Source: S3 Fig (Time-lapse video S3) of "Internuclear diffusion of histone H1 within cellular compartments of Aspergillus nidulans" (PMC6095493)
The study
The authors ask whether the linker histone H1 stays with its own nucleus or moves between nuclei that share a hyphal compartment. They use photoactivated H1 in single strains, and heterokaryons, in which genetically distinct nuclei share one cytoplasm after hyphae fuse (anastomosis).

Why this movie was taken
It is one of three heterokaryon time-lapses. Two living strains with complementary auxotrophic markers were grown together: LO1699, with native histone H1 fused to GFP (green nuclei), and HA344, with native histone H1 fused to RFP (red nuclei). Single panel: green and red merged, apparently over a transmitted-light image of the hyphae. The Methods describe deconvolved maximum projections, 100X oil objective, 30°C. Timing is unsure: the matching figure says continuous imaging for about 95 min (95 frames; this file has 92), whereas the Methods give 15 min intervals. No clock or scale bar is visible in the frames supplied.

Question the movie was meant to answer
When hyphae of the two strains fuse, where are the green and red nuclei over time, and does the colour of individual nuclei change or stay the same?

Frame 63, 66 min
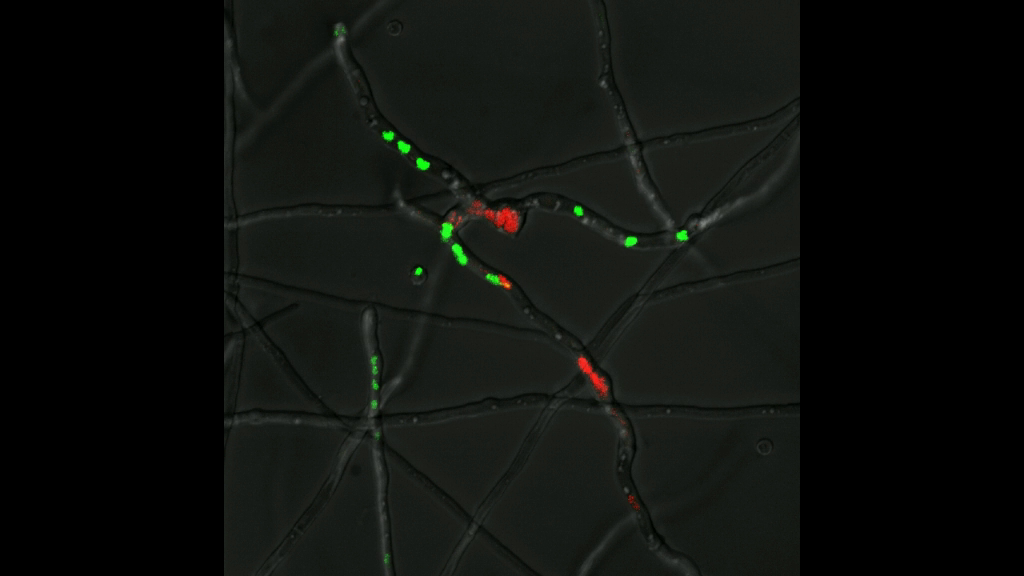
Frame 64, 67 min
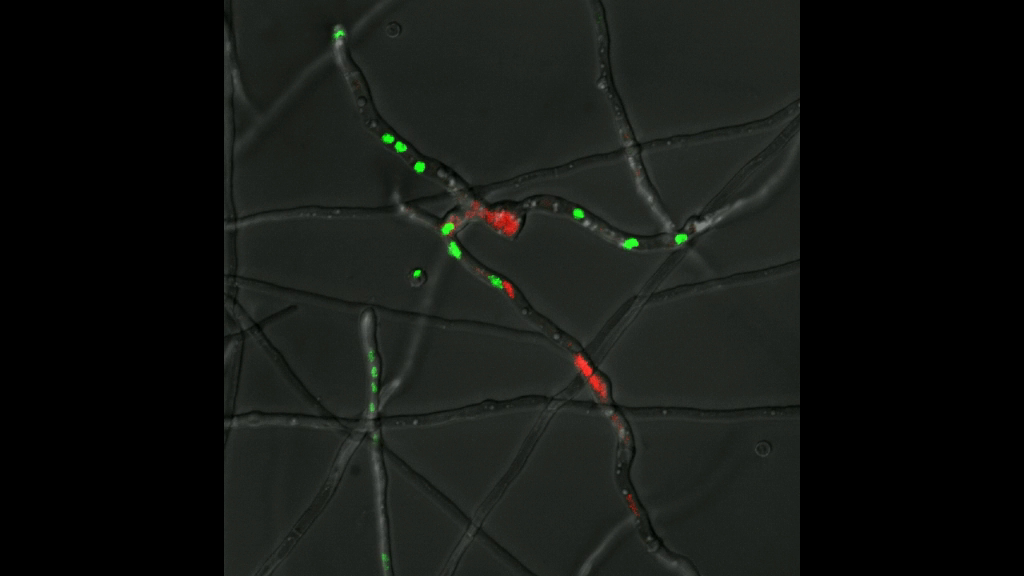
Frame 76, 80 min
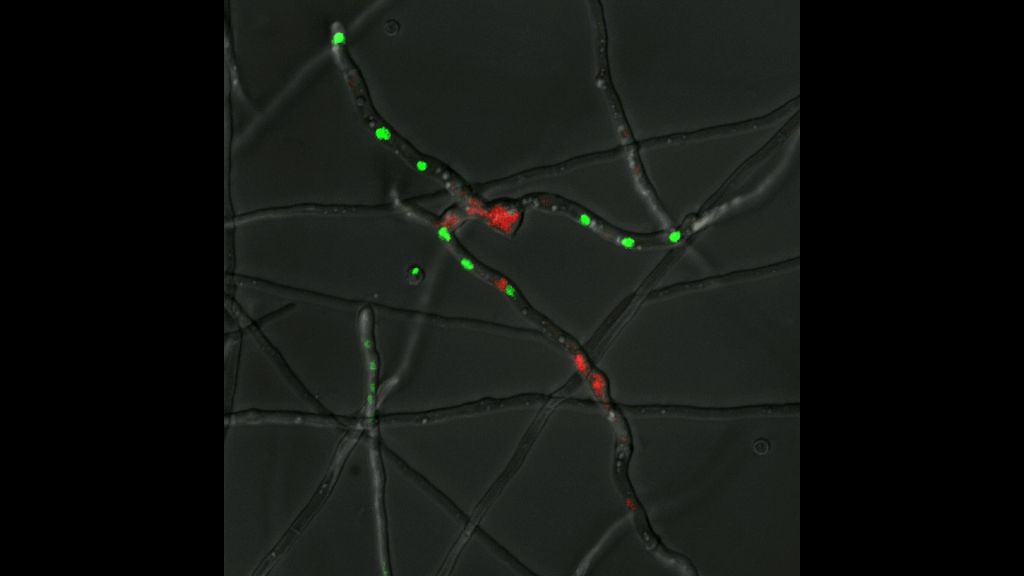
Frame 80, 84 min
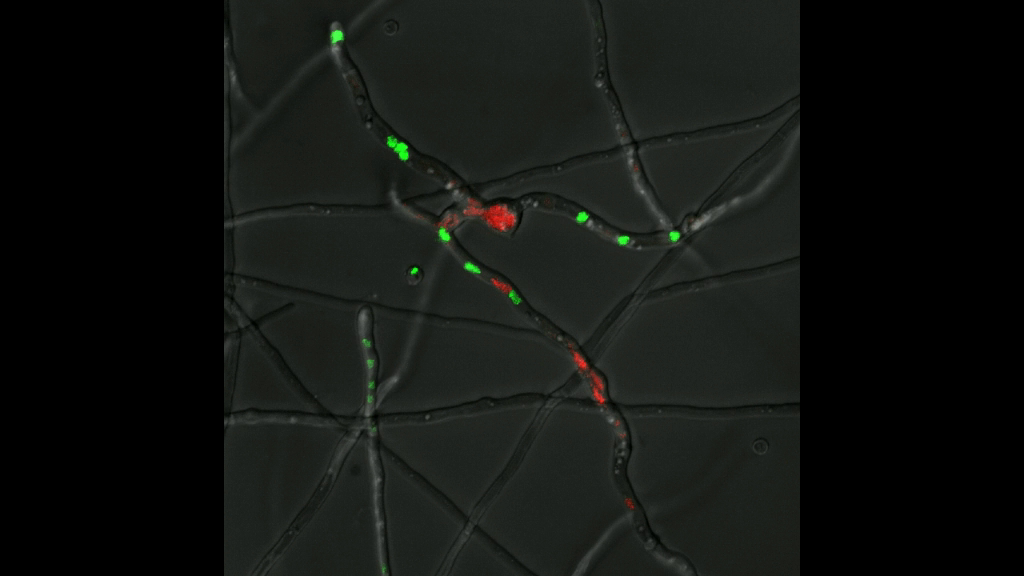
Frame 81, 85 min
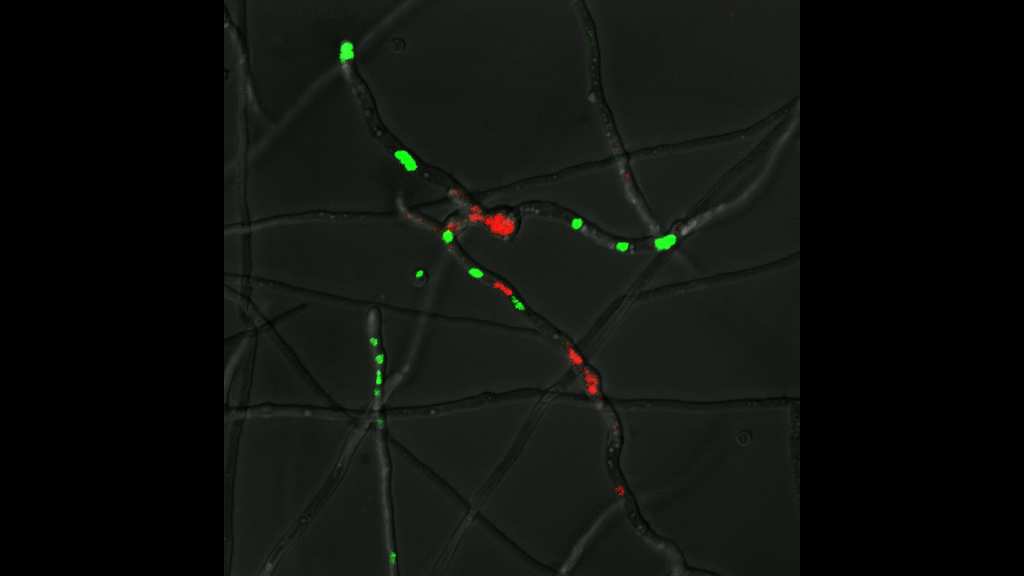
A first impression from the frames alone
Single parental H1 tag persists in nuclei that share a tube and touch for many minutes. Seen: during and after both passings each nucleus shows one visible tag, and mixed pixels at 66 min vanish within a frame. Known: linker histones in many eukaryotes exchange on chromatin within minutes, and new histone is made in the cytoplasm, so a shared lumen should allow crossing. Inference: A. nidulans H1 may be bound unusually stably, little H1 may be made now, new H1 may be imported close to its source nucleus, or contact may be too recent. Because nuclei do not merely coexist but touch and change order, poor mixing of neighbourhoods is a less adequate explanation here.

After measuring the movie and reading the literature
Touching nuclei keep their own histone colour
In one filmed fungal tube, one red-tagged nucleus and the two green-tagged nuclei that squeezed past it each kept their own colour, which the authors themselves report; why this happens was not tested.

The cause cannot be tested here: there is no mitosis marker, no soluble cytoplasmic marker, no photobleaching and no raw data. What can be checked is colour, in one tube of one movie, for one H1-RFP nucleus and the two H1-GFP nuclei that passed it.

The first green nucleus touches the red one at frame 62, lies beside it at about 68-76 and is below it by 78. The second swaps with the same red nucleus between frames 85 and 86. In 3 of 3 nuclei no second tag remains. Green in the red nucleus reads 3.69 before, 6.35 during and 3.14 after contact; red nuclei that no green had touched read 3.42, 4.47 and 3.13. A second background choice gives 4.12 before and 4.04 after. The rise during contact is larger than in controls. Overlap in a projection plus the display step at frame 64 explain it, but the step at 81 could hide a small real transfer. A 2% display offset would have shifted the mean by 3.3 standard deviations, a statement about this saturated 8-bit export and not about protein. The yellow patch at frame 63 shrinks at once, but smaller ones recur until about 74.

Both other movies show mixed nuclei. In S2, raised green in red nuclei outlasts frames 38-40; the surge itself is inflated by a brighter whole image, with repeated frames. In S1, overlap was not excluded and some nuclei carry green early. Firm H1 binding as a species property therefore has little support.

The likeliest reason is brief contact without division, which the authors suggest. Right-arm objects stay at 3, below-junction greens at 4 from frame 59 and the passed red at 1; this does not exclude mitosis. Against a simple mitosis rule, 3 of 8 photoactivated cells kept signal in the activated nucleus or presumed daughters, two of them after mitosis in that compartment. S1 and S2 last about 15 h, so time and division are confounded; the frame interval of S3 itself is stated inconsistently.

The paper reports the result in its text and as the title of Fig 3, with these frames printed, and separates channels at frames 1 and 88 in S4. Figs 1, 2 and 4 and Table 1 were also opened. No nearer paper was found; passages of three related papers add no test of it. Only a per-nucleus display measurement is new, so interest is low.

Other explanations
1. Exchange too slow or faint for this display (about 30%). For: saturated 8-bit merge; only 5 frames after the second pass; contact-time rise exceeds controls; the authors say diffusion may be below detection. Against: a 2% display offset should have shown.
2. H1 unusually firmly bound in A. nidulans (about 5%). For: nothing specific. Against: mixed signal in the S1 and S2 movies of the same strains. In human cells H1 moves within a nucleus in seconds, about 25% immobile, which does not address leaving a nucleus.
3. No open cytoplasm, or overlapping tubes (about 5%). For: projection, no soluble marker. Against: one outline and two swaps in it.
4. New H1 imported near its source, or little made (about 5%): untestable here.
5. Display or splice artefact as cause of persistence: rejected, since 3 of 3 nuclei behave like untouched ones in the same frames; it does explain part of the frames 64-80 rise.

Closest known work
Nearest: PMC6095493 (opened), the source: same movie, same observation, the no-mitosis and detection explanations. Left as new: only a per-nucleus display measurement.
PMC10411585 (passages opened): Neurospora crassa H1-GFP/H1-mCherry syncytia; histone diffusion noted as a minor concern for spore counts; no touching nuclei followed in those passages.
PMC4053610 (passages opened): H1 mobility inside human nuclei; no transfer between nuclei.
PMC7600787 (passages opened): review citing the source; no new test in the passages read.
The Roper (Neurospora) and Fusarium heterokaryon papers were not found open and are known only from the source's account.

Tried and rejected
A lasting second-colour rise: not found (3 of 3 nuclei). Mixing as a positive control: seen in 2 of 2 other movies, with display and overlap caveats. Nuclear doubling as a mitosis proxy: none seen where counts are stable, but too coarse to exclude division. Before frame 47 counts fluctuate with the display and were not used. Tip growth: registration unreliable across the step at 81; little movement from 47 to 80. Frame interval: not resolved independently; Fig 3's continuous 95 min was adopted, whereas Methods say 15 min. At 15 min the contact would span hours and the 'too short' explanation would weaken greatly.

